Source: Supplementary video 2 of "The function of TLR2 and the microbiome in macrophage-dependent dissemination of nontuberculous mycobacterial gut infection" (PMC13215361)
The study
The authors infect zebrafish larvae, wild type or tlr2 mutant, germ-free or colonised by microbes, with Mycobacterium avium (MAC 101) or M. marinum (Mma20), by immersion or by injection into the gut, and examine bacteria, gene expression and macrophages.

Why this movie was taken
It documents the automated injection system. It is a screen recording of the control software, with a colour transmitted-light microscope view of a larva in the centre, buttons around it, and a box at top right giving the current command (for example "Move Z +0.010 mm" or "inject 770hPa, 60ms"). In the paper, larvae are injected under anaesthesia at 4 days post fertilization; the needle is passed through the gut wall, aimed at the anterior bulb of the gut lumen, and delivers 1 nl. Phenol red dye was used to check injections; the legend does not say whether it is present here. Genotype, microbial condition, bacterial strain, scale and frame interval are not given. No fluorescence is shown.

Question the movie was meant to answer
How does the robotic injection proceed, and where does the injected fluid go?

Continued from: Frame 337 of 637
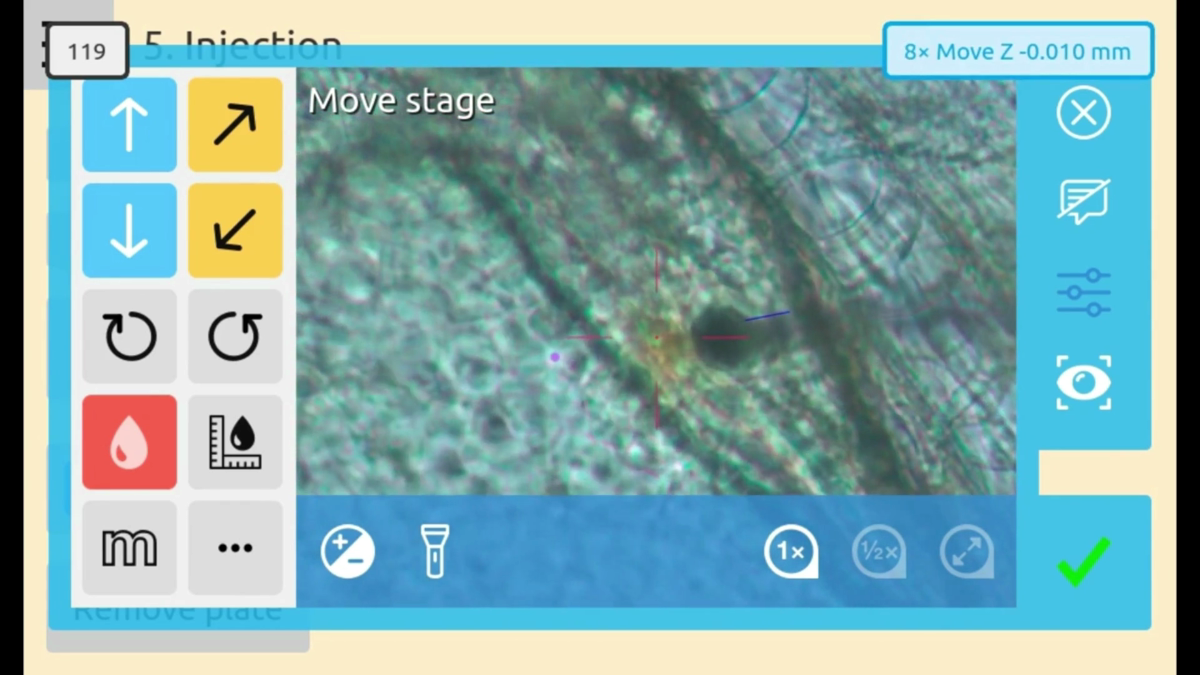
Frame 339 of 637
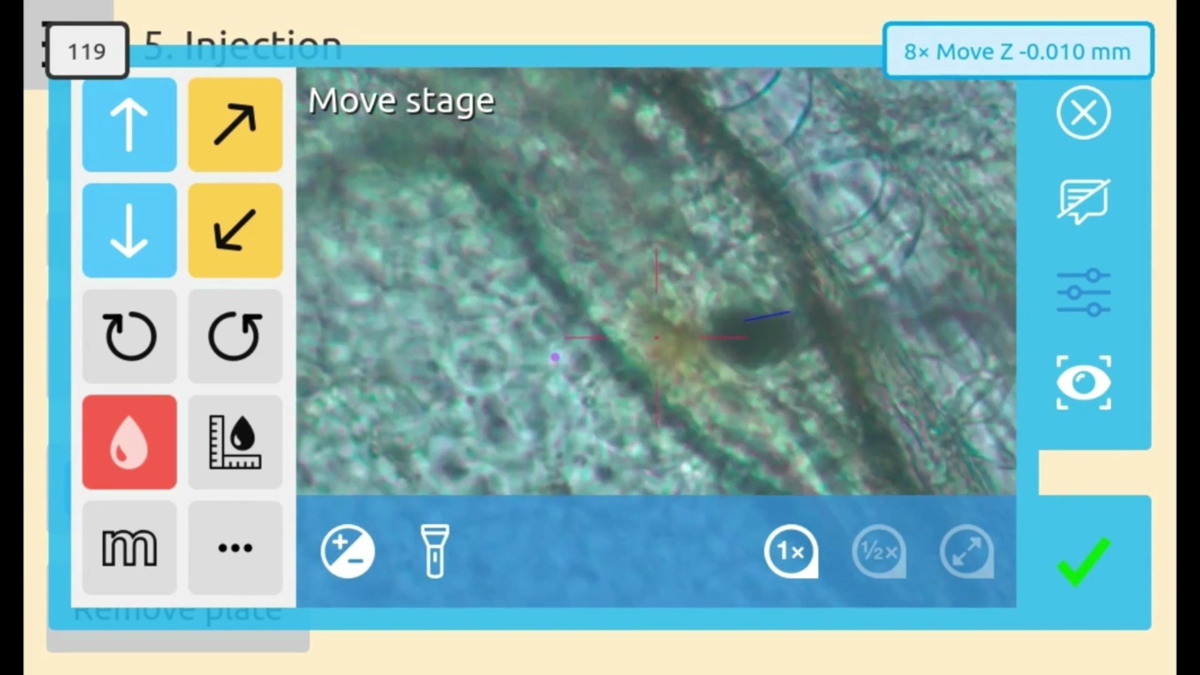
The larva's gut is still being viewed through a changing depth, as the last of the Z steps takes effect. The dark knob shifts farther toward the muscle and blurs, while the tissues move sideways only slightly and the tinted patch stays about the target mark, near the yolk-side border of the presumed gut band. The tint therefore does not belong to the knob. It could still belong to the needle, whose end was aimed at that mark: because the tissue barely moves sideways, its position cannot separate fluid in an unfocused glass end from material in or on the gut. The patch looks slightly broader but also fainter, and without an injection command this is probably uncovering and focus rather than spread.

The yolk margin and the band's width hold nearly steady, so the gut is not filling. The knob slides past without visibly dragging the granular tissue, which argues against anchorage in the wall at this plane. Large, rounded outlines beside the muscle also sharpen, possibly vacuolated notochord cells, which would place the focus nearer the midline.

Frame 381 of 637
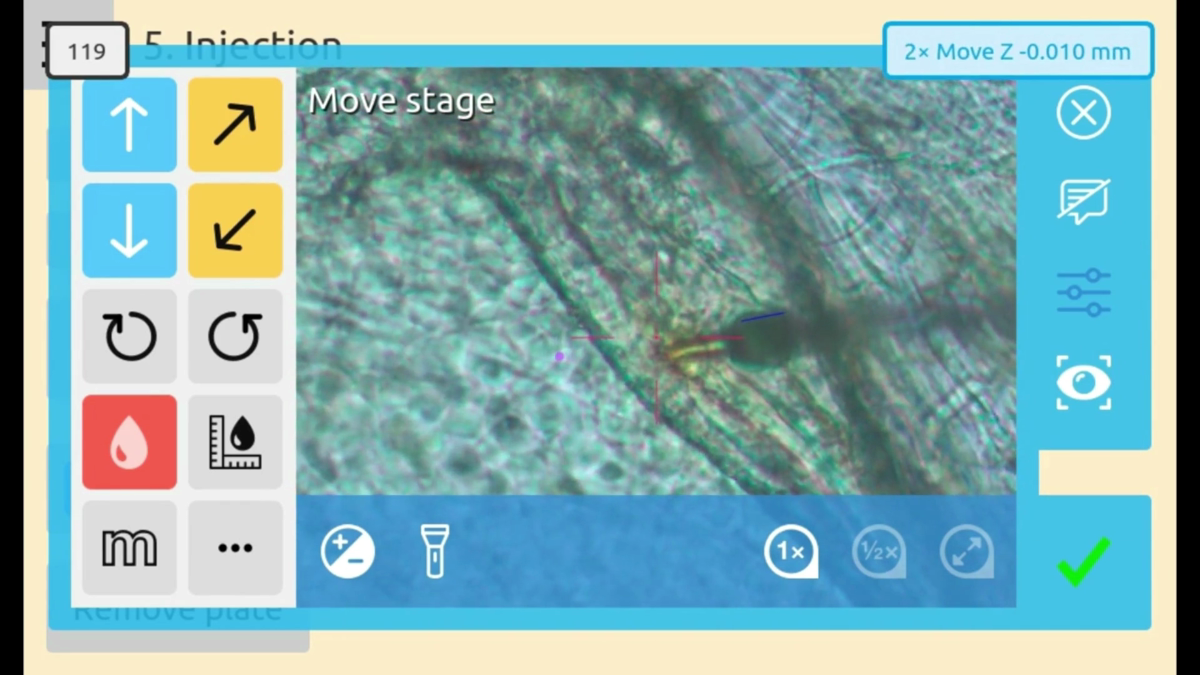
The needle's working end probably lies at the gut, while the larva stays passive. A focus jump (F 3.03 to 5.03), not tissue movement, turns the diffuse tinted patch into a thin, straight, tapering structure with paired bright borders. It continues the shaft's line beyond the dark knob and ends near the target, as a fluid-filled glass capillary would. This settles the earlier uncertainty: the tint belongs largely to the needle, and the knob is not its tip. Because the knob slid along the shaft during the Z steps, it more likely marks where the shaft crosses skin or a liquid film than a thick part of the glass. Dye in the fluid could tint the capillary, though bile-stained gut contents behind glass remain possible.

The same refocus replaces the rounded, notochord-like outlines with muscle fibres and brings back the gut's long folds. Those folds converge near the capillary end, which could reflect tenting by the needle or normal folding. One later Z step alters the tissue little, and a second is announced as the interval ends; without spread or distension, entry remains unproven.

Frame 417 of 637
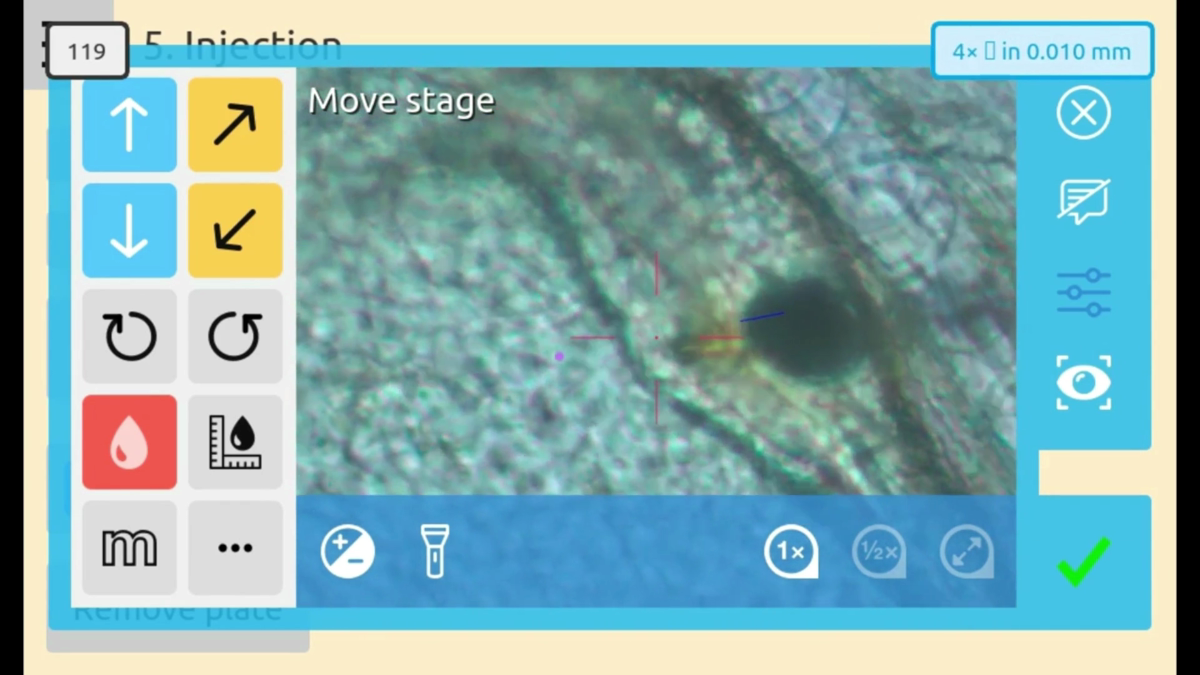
The larva is now being driven onto the needle, and the boundary between gut and yolk yields locally before or during puncture. Over four "in" steps the yolk, gut and muscle all slide together toward the needle base while the capillary point stays at the target, so that shift is carriage of the whole body. Against this common movement, only the yolk margin facing the needle is pushed yolkward, and its bend roughly doubles in depth while the margin to either side keeps its place. An elastic wall and its coverings, pushed at one point, would deform this way. The long folds blur and yolk granules look finer, so a change of optical section contributes.

Before the first "in" command, and just as the second Z step takes effect, the dark knob abruptly swells into a large, smooth-edged disc. Glass cannot widen, so a liquid meniscus or bubble around the shaft, or light bent by dimpled skin, is more likely. The disc then rides with the body through the "in" steps, as a feature at the body surface would.

The capillary's tint softens into a halo but stays close to the glass. Without an inject command, or tint running along the gut, this is not evidence of delivery; lumen entry is plausible but unproven.

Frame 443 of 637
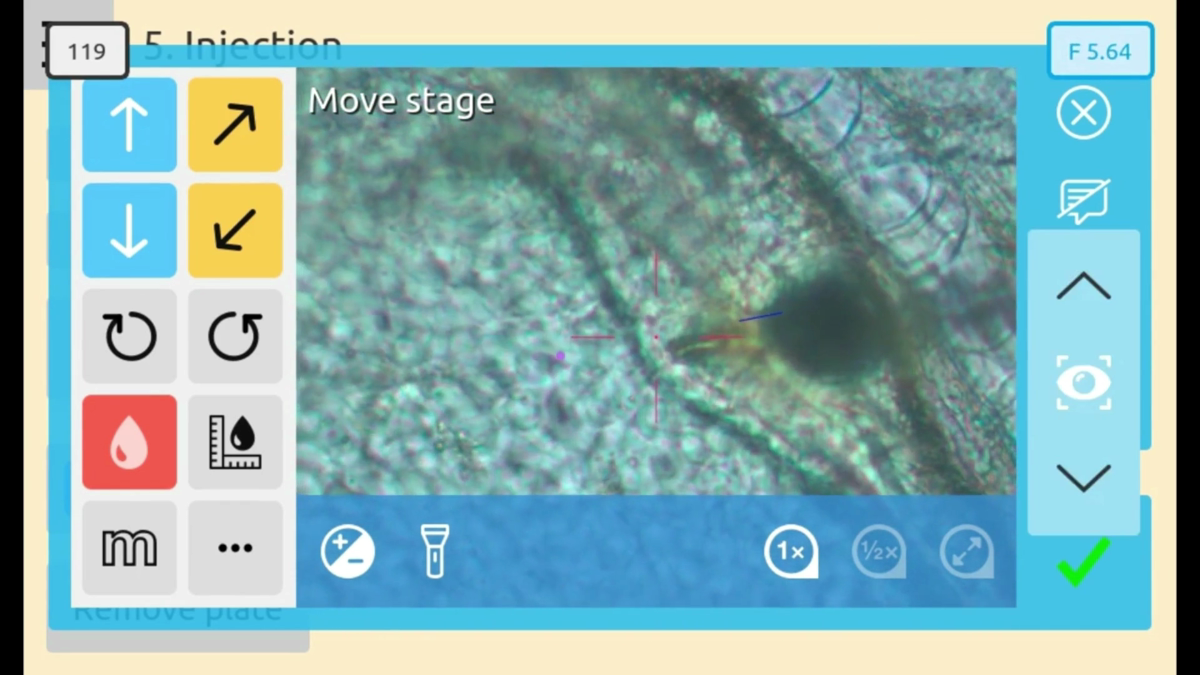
The needle tip now appears to lie within the larva's gut region, at or near the depth of internal tissue, although lumen entry is still not proven. A fifth "in" step carries the body a little farther along the needle, and then refocusing (F 5.30 to 5.64) turns the haloed end into a crisp, tapering point with a bright central line. Large, curved outlines beside the muscle sharpen with it. If these are vacuolated notochord cells, tip and focus are near the larva's midline, where the gut also lies, which supports penetration better than the earlier surface views did.

The point ends just short of the yolk border. That border stays continuous and bent beside the needle, so the yolk is not visibly pierced, although the clearance is small. During the fifth step the dark disc shifts by the same amount as muscle and yolk while the point stays at the target. The disc is therefore fixed to the body rather than to the glass tip, as dimpled skin or a meniscus at the entry site would be.

The tint remains along the glass. The gut neither widens nor fills, so nothing indicates delivery.

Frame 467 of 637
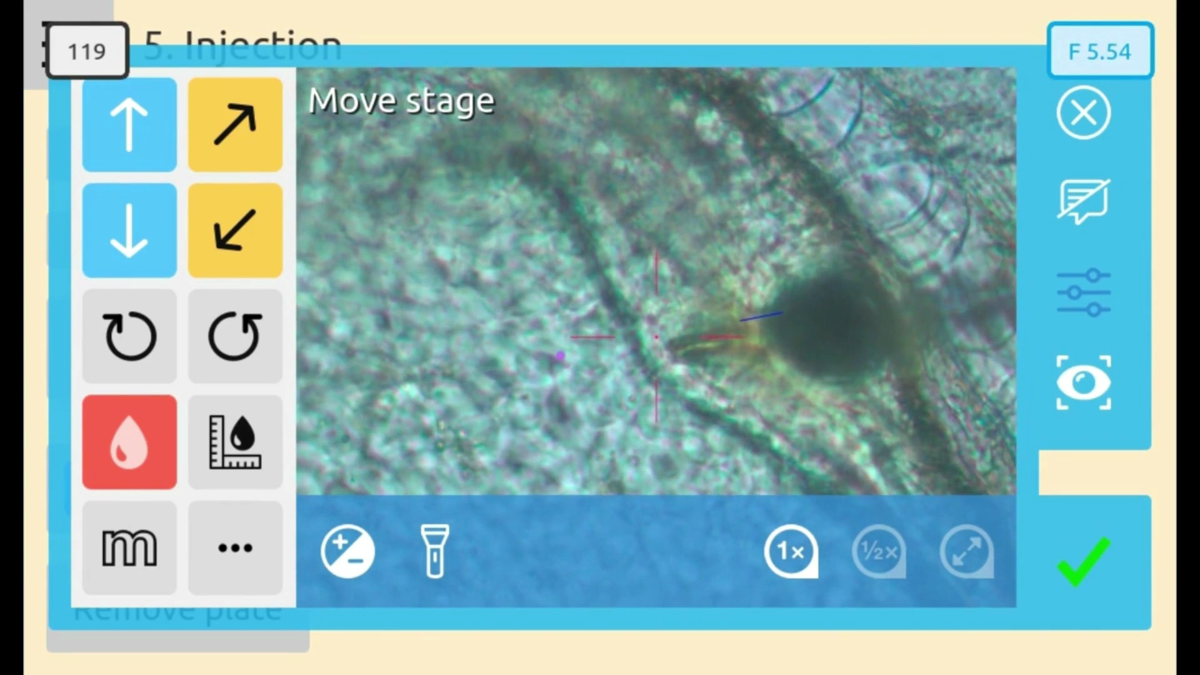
The larva's tissues hold still around the stationary needle, giving a baseline just before any delivery. The only change is a small focus correction (F 5.64 to 5.54), which slightly softens the curved, notochord-like outlines and the capillary edges without moving the yolk border, gut layers or dark disc.

The gentle bend in the yolk border persists beside the point, with no slow recoil or sudden slip. Tissue that is still pressed and tissue already pierced could both look this way, so the steady shape does not settle whether the gut wall has been crossed. The tint also stays along the glass and does not creep into neighbouring tissue, which argues against a large passive leak, though a small one or untinted fluid would be missed. The gut shows no visible contraction or filling, and no inject command has appeared, so delivery remains undemonstrated.

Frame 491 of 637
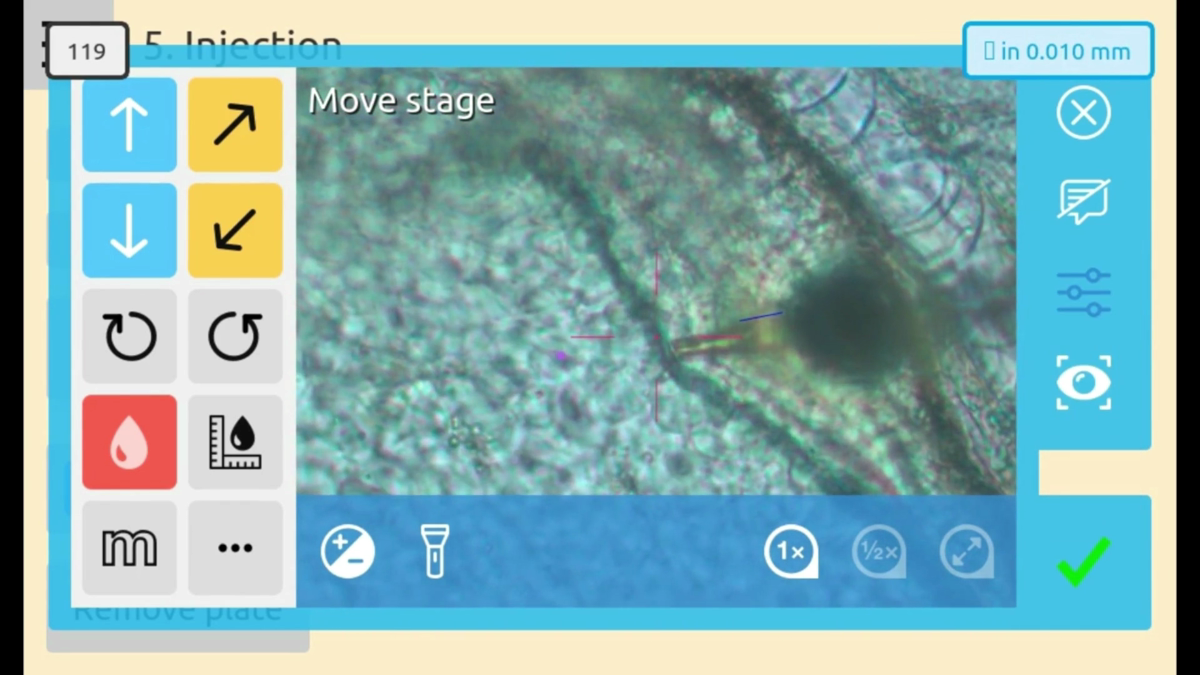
The gut-yolk boundary is brought up against the needle's point as the larva is driven one step farther onto it. A single "in" step carries yolk, gut, muscle and the dark disc together toward the needle base while the point stays put. The boundary moves with them, and slightly more, so most of the small clearance closes and the boundary comes to meet the point. The bend there becomes narrower and more kinked, but no deeper than before; it then persists without recoil, so the tissue is probably still loaded.

A kink centred on the point is better evidence of mechanical contact than a change in optical section alone, although the extra shift of the boundary shows that section changes contribute. The tip may have crossed the lumen and reached its yolk-side wall, or it may be pushing the unpunctured gut wall against the yolk. The boundary remains continuous, with no visible yolk leakage, but further advance would risk missing the lumen.

The disc's movement with the body again suits a feature at the body surface. Tint stays along the glass and the gut does not fill, so delivery has not been shown.

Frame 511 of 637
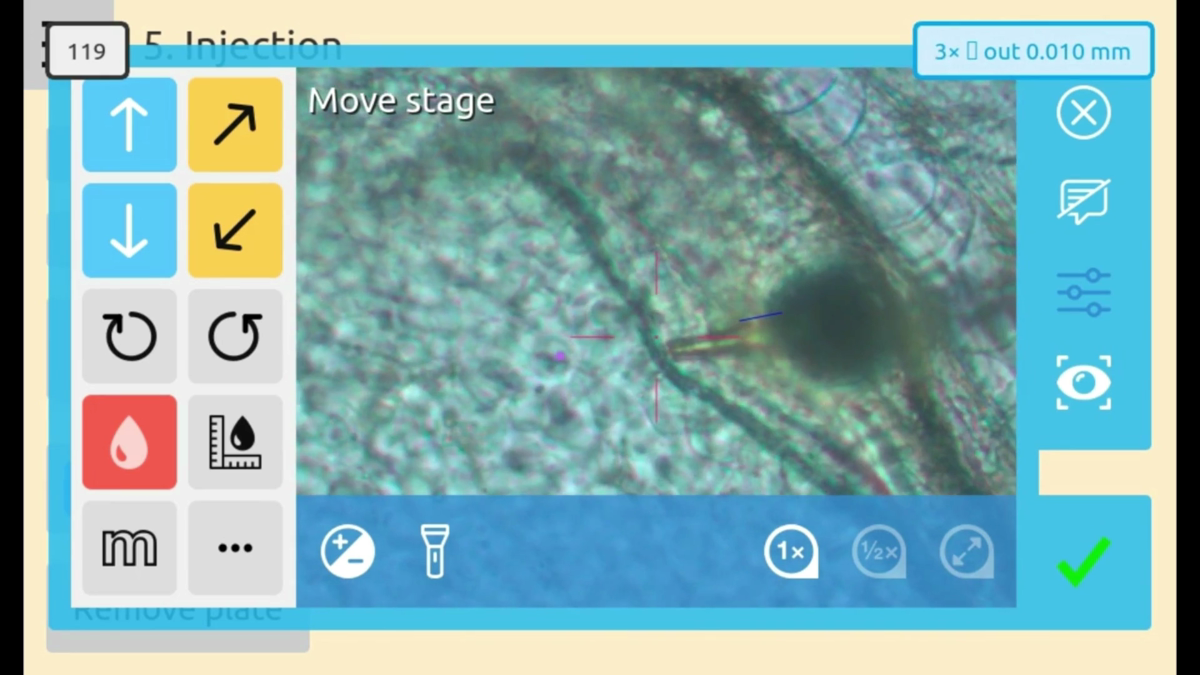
The needle is being eased back, and the bend in the gut-yolk boundary begins to relax like a lightly stretched elastic sheet. Across three "out" steps the yolk, gut, muscle and dark disc all slide back together while the capillary point stays at the target, so most of the visible shift is carriage of the body off the needle. Allowing for that, the bend beside the point becomes about a quarter shallower. The change follows the steps without a sudden slip, which supports my reading that the boundary was under load. The bend remains and the clearance is still very small, so some load, or tissue held by the glass, may persist. Probably the operator overshot and is backing the tip off the far gut wall.

The body returns less per step than it moved during the advance. The earlier "out" steps, made before any sign of entry, did the same, so slack in the stage is a simpler cause than tissue gripping the glass.

Yolk granules look coarser, so a depth change contributes too. The boundary shows no visible tear or yolk leak, though a capillary-sized puncture could reseal unseen. Tint stays along the glass and the gut does not fill, so delivery is still not shown.

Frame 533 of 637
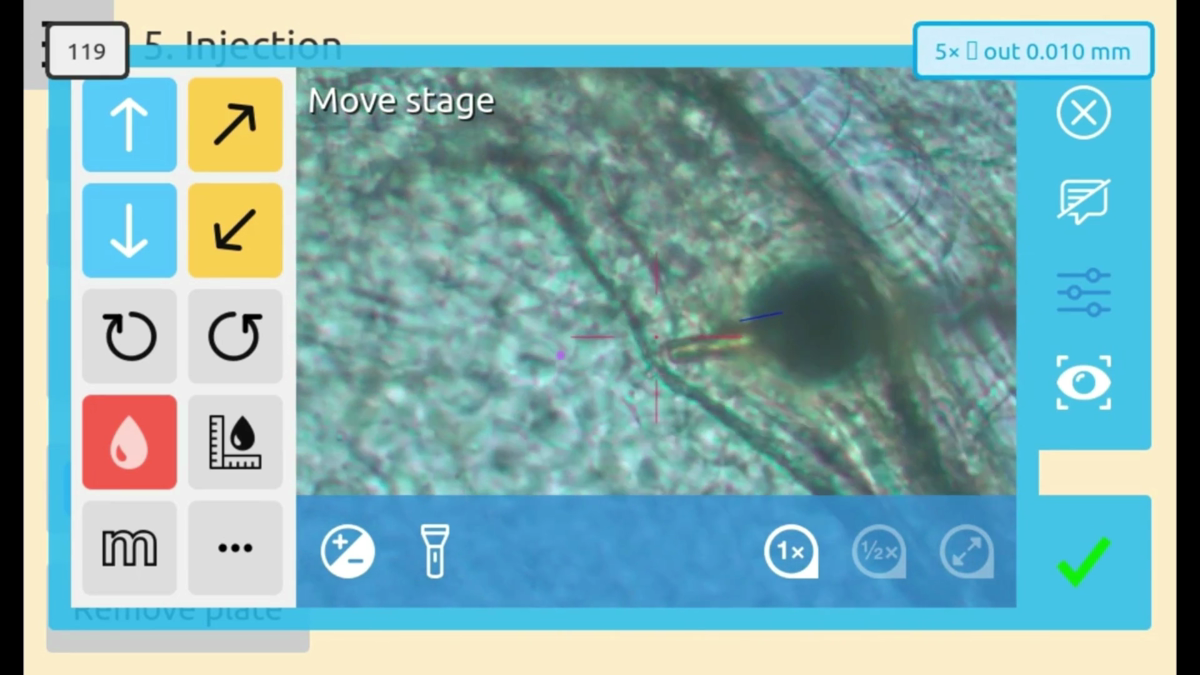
The tissue at the gut-yolk boundary keeps unloading as the needle is eased back. It holds still between commands and shifts with the two further "out" steps, most clearly the last. Yolk, gut, muscle and dark disc slide back by equal amounts while the capillary point stays at the target, so the shift is carriage of the larva off the needle rather than contraction or free recoil. Within that movement the bend becomes only slightly shallower. Some bend remains, so the boundary may still be lightly pressed, may stick to the glass, or may naturally curve here.

With the last step, a thin strand becomes visible within the presumed gut band, converging on the point from the side away from the trailing folds. It could be gut wall or epithelium drawn toward the needle, which would fit glass gripping tissue. The yolk also turns more streaky, so a fold brought into focus is equally possible.

The disc's return with the body shortens the visible capillary, in keeping with a superficial entry-site feature. Tint stays along the glass, the gut does not fill, and no inject command has appeared, so delivery remains undemonstrated.

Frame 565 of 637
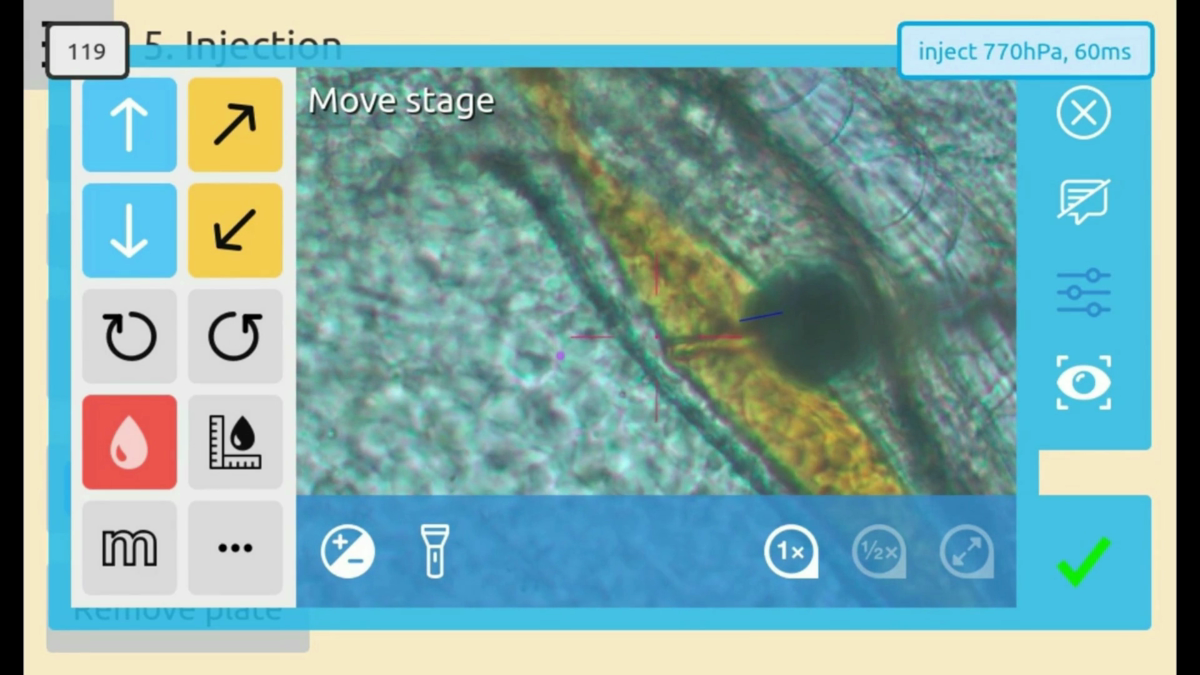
The gut lumen is now very probably filled: a pressure pulse (inject 770 hPa, 60 ms) drives tinted fluid out of the capillary and along a collapsed epithelial tube in both directions. The tint appears abruptly with the command, then holds almost steady, so pressure rather than peristalsis spreads it. Phenol red is a likely source of the tint.

The fluid stops at sharp edges, tapers at one end and leaves the field at both ends. A thin pale layer, probably gut wall, now separates it from the yolk margin, which bows yolkward and loses its bend at the needle as the lumen opens. Yolk and muscle stay untinted, arguing against injection into either; fluid spread through the body cavity would be expected to follow the gut's outer surface. Mottling inside the tint probably reflects epithelial folds.

This resolves my doubt about puncture: the tip was most likely already in the lumen, near its yolk-side wall. No obvious leak appears, but the disc hides the entry site, and bacteria cannot be seen.

